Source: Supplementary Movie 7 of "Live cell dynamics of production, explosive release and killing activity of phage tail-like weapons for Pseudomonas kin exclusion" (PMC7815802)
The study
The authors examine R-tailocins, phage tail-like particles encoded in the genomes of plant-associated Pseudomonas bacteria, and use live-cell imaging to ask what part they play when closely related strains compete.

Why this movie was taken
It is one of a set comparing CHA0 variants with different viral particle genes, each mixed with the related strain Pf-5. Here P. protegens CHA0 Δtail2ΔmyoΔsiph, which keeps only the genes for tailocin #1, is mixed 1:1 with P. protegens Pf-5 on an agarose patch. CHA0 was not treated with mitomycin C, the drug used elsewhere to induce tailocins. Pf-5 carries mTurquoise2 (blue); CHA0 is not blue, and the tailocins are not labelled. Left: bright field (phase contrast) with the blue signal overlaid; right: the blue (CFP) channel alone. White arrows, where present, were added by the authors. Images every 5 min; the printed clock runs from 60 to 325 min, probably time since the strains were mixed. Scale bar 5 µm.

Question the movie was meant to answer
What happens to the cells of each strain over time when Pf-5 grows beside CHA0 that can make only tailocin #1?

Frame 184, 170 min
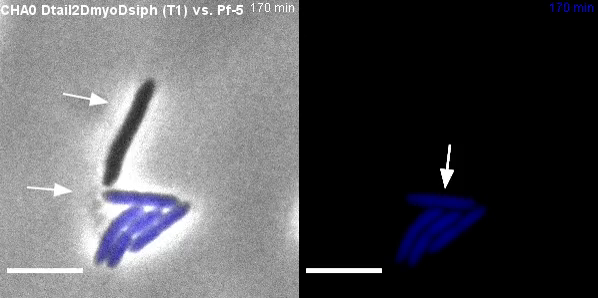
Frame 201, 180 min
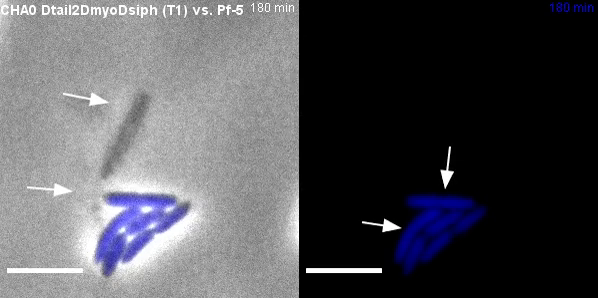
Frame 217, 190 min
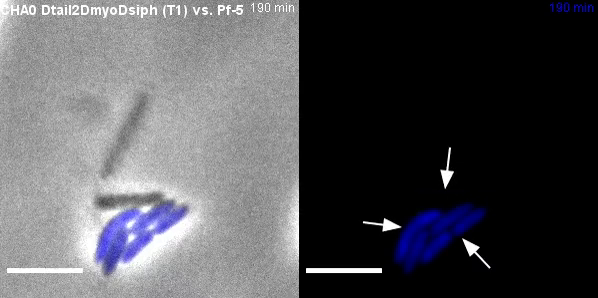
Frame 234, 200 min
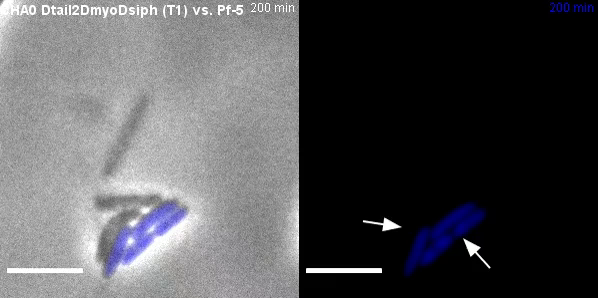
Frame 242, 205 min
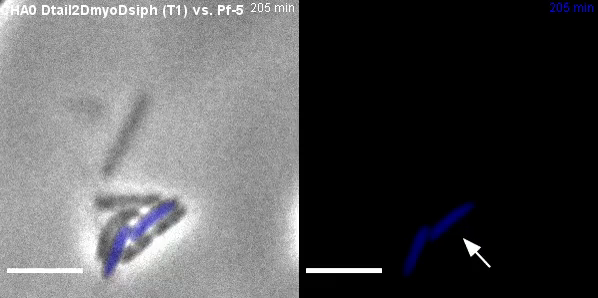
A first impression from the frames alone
Doomed Pf-5 cells stop elongating and brighten 15-25 min before losing mTurquoise2. Seen: the two CHA0-facing cells nearly stop lengthening and brighten by roughly a quarter to a third by about 180 min, mostly within 5 min of the first CHA0 lysis. The outer pair does the same from 180-185 min. All four later lose their label in abrupt steps of 5 min or less. Established: tailocin killing is usually described as rapid membrane depolarisation, and the tube is probably too narrow to pass a fluorescent protein. Inference: the hit and the envelope failure may be separate events with a long sealed phase between them. Brightening could mean water and ion loss concentrating the cytoplasm, continued synthesis without dilution, or a change in focus or cell height. An early rise by about a quarter within 5 min is fast for synthesis alone.

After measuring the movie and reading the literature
Tailocin victims stop growing, brighten, then burst
In this movie all four target cells that later died first stopped lengthening, stayed sealed and grew brighter for about 15 to 25 minutes before suddenly losing their fluorescent contents, although two survivors also slowed and brightened without bursting.

Untested first: tailocin hits are invisible here and no voltage dye, translation block or raw intensities exist, so cause per cell and mechanism of brightening are inferred.

Seen: all four Pf-5 cells that lose label in this movie first stop lengthening and brighten. Fitted jointly with their neighbours, the two cells facing the lysed CHA0 daughters lengthen until 170 min, then stop (65 to 64-67 px; 67 to 68 px). In that 5-min step they brighten 23% and 18%, while the two inner sisters change 3-4% and keep growing. The outer pair follows from about 180-185 min. Label goes at 190, 195 and 205 min with phase paling. Nothing saturates, and lamp or focus steps elsewhere affect all cells. The outer pair dims 11-13% one frame before loss.

Brightening is not a death mark. Both survivors slow from about 205 min and double their total signal from 230 to 325 min without loss. They may be sublethally hit or merely slowed.

Repeats: in Movie 10, two cells lying apart brighten from 155 min and lose label at 225 and 320-325 min, so the sealed phase can exceed two hours; their signal saturates and their length arrest is by eye. In Movie 6, four doomed regions saturate before loss, but two survivor regions also rise, partly by blur. Movie 9 agrees by eye. In tailocin #2-only Movies 8 and 11 Pf-5 keeps growing, with a slow crowd-wide rise; only cluster means were measured. Mitomycin C, lysate or light alone are thus unlikely.

Mechanism: water loss should conserve total signal and shrink cells. Total rises in four of four (about 20-63%), A's width does not fall and its phase does not darken. The favoured inference is mTurquoise2 made or maturing without dilution. Against it, the first step in total (+23-26%) exceeds earlier steps (+4-15%); photophysics, cell height or the clipped background may contribute.

The paper scores killing as ghost cells. In the keyword passages and in Figs 5, 6 and Supplementary Fig. 4 I found no mention of arrest, brightening or delay. Its liquid CFU, tenfold down at 30 min, suits viability loss before label loss. A review describes immediate depolarisation with ATP production ceasing, which sits awkwardly with continued accumulation. Searches of open titles and abstracts gave no single-cell account. Arrest with accumulating stable reporter is ordinary physiology; what is left as new is its timing in tailocin victims.

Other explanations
1. Water and ion loss concentrating the cytoplasm, 0.15. Predicts constant total and shrinkage. Against: total rises in 4 of 4 cells, A's fitted radius does not fall (5.6 to 6.4 px), phase does not darken (A red about 91, 93, 89, 98 at 170-185). Background clipping weakens the total test.
2. Focus, cell height or lamp as whole explanation, 0.08. Global steps hit all cells; the 170-180 rise spares C1/C2. Single-cell tilt or lift could add to the first step; A's apparent widening fits slight defocus too.
3. Altered photophysics, faster oxygen-dependent maturation, or blue autofluorescence, 0.2. Would suit the fast first step; not testable here.
4. Blue-light damage (known to arrest B. subtilis, PMC7193368, abstract only), under 0.05: tailocin #2 fields grow under similar imaging.
5. CHA0 lysate or mitomycin C rather than tailocin #1, 0.1: Movie 11 has mitomycin C and several arrowed lyses beside growing Pf-5; Movie 7 has no mitomycin C. Movie 8 shows few lyses, so is the weaker control.
6. Spill-over from neighbours: handled by joint fitting in Movie 7, but real (C1 amp 113 falls to 95 when B vanishes) and not removed in Movies 6 and 10.
(Rivals overlap, so figures need not sum to one.)

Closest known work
Nearest opened: PMC7815802 (source). Same movies; reports tailocin #1-dependent loss of blue cells. Left as new: the order arrest, brightening, delayed loss, with timings.
PMC12694933 (R-pyocin primer, opened by keyword): one hit gives immediate depolarisation, ATP production stops, cell dies. Same weapon class; no long label-rising sealed phase in the passages read.
PMC13455828 (F-pyocin structures, opened by keyword): cites Uratani and Hoshino 1984 on pyocin R1 depolarisation; that paper not opened.
PMC8092213 (tailocin persistence, P. syringae; abstract only): survivors, a different question.
PMC7193368 (light-induced growth arrest; abstract only): a rival.
From memory only (leads): stable fluorescent proteins concentrate when growth slows; R-pyocins kill without prompt lysis. These would make the parts ordinary.

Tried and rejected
- Global lamp/focus as cause: rejected with C1/C2.
- Water loss as main cause: disfavoured, not excluded.
- Brightening as a specific mark of death: rejected (2 of 2 survivors brighten; unkilled Pf-5 in Movie 8 brighten slowly).
- Movie 6 whole-cluster mean: uninformative through saturation; fixed ROIs used instead, but cells drift through them.
- Movie 10: saturates from about 170 min; threshold area still grows by blooming (1028 to 1455 px from 150 to 175), so length arrest there rests on the outlines by eye. A global dimming at 150 min lowers its baseline; against 145 min the gain is 79%, not 86%.
- Movie 11: crude cluster means fluctuate about 20% between frames, so a small single-cell rise would be missed.
- Movie 9 by eye only. Movies 4, 5, 12 not opened (limit of five).

